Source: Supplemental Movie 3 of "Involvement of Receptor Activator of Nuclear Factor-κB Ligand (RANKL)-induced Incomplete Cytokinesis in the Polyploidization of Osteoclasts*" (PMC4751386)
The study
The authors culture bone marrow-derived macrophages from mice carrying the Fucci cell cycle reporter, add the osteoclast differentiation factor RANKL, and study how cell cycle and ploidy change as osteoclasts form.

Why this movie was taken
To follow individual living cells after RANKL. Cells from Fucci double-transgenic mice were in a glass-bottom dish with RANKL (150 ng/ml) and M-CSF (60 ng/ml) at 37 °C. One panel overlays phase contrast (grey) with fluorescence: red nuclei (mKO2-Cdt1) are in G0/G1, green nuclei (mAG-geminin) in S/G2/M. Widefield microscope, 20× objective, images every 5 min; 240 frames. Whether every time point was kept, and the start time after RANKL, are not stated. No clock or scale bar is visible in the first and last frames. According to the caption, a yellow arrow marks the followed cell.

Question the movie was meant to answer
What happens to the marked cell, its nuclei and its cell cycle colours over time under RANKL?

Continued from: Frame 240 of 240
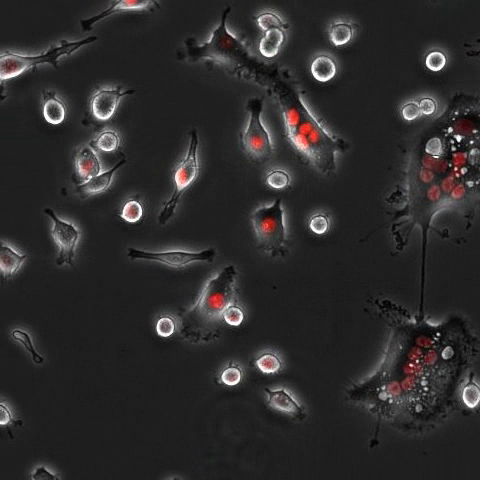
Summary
Macrophages under M-CSF and RANKL first multiply, then fuse into multinucleated osteoclast-like cells. Fucci follows this through protein destruction: Cdt1 accumulates in G0/G1, geminin in S/G2/M. Steps between frames alternate roughly 1:2 in length, so one time point in three seems to be missing; if the short step is 5 min, the movie spans about 30 h.

Until about frame 120 (15 h), most precursors are mononucleate and many divide, with daughters losing geminin as APC/C destroys it. Cdt1-positive cells then become more common, from about two detectable nuclei near frame 136 to about twenty by frame 196, though migration through the field contributes. The first convincing fusion comes near frame 188 (23 h), and fusion dominates from about frame 217 (27 h). The fusing nuclei I could score carried at least weak Cdt1, and no multinucleated cell here visibly regained geminin. Syncytia sometimes dimmed in Cdt1 as they gained nuclei or spread, probably through dilution or flattening. Many contacts never led to fusion, so touching is not enough. Mononucleate neighbours kept cycling to the end, so the two programmes coexist.

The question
The movie largely answers the question. The followed cell is Cdt1-positive in G0/G1 (frames 41–61), then switches to geminin (frames 62–72). It rounds up near frame 87 while geminin is still nuclear; geminin spreads through the cell at frame 103 and vanishes at frame 105 as two lobes form. From frame 107 there is one large cell, and no daughter leaves, so cytokinesis failed. Geminin lasted about 5.4 h. Cdt1 returns by frame 150, and two nuclei become increasingly distinct (frames 158–204). Still without geminin, the cell takes in a small, weakly Cdt1-positive neighbour at frame 208, whose nucleus then brightens as Cdt1 is shared. Three further probable fusions (frames 217, 219 and 224) leave about six nuclei. Membrane merger is inferred, the arrow is intermittent, and one cell without an untreated control cannot show that RANKL causes this.

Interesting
1. Syncytia are selective: Cdt1-positive neighbours fuse while other touching cells stay separate. Other work also finds selective partner choice (PMC4048669) and that progenitors synchronised in G0–G1 form osteoclasts more readily (PMC5000689). G0/G1 cells may be more fusion-competent, or Cdt1 may simply mark later differentiation. Moderately sure of the pattern, unsure of cause. Test: score all contacts by Fucci state, alongside a DC-STAMP or NFATc1 reporter, and arrest cells with a CDK4/6 inhibitor.

2. Two routes produce binucleate cells: failed cytokinesis in the followed cell, and fusion of two mononucleate Cdt1-positive cells (frame 224). Two other rounded cells also lost geminin, became two-lobed and reverted to one cell (frames 222–224 and 234–236), so failure may recur. In a companion movie, a cell formed by the same two-lobed reversal shows two nuclei that switch to geminin together, so such cells can re-enter S phase before any fusion. Moderately sure. Test: membrane and histone labels, with mixed-colour precursors to distinguish the routes, then compare later fusion and S-phase entry.

3. Late in the movie, bright vesicles and compact bodies fill the large syncytia, and a thin strand links two of them (frame 240). The vesicles may be vacuoles or engulfed cells; the strand may be a cytoplasmic bridge or mere adhesion. Low confidence. Test: lysosome and apoptosis dyes, and photoactivated GFP to check for transfer along the strand.

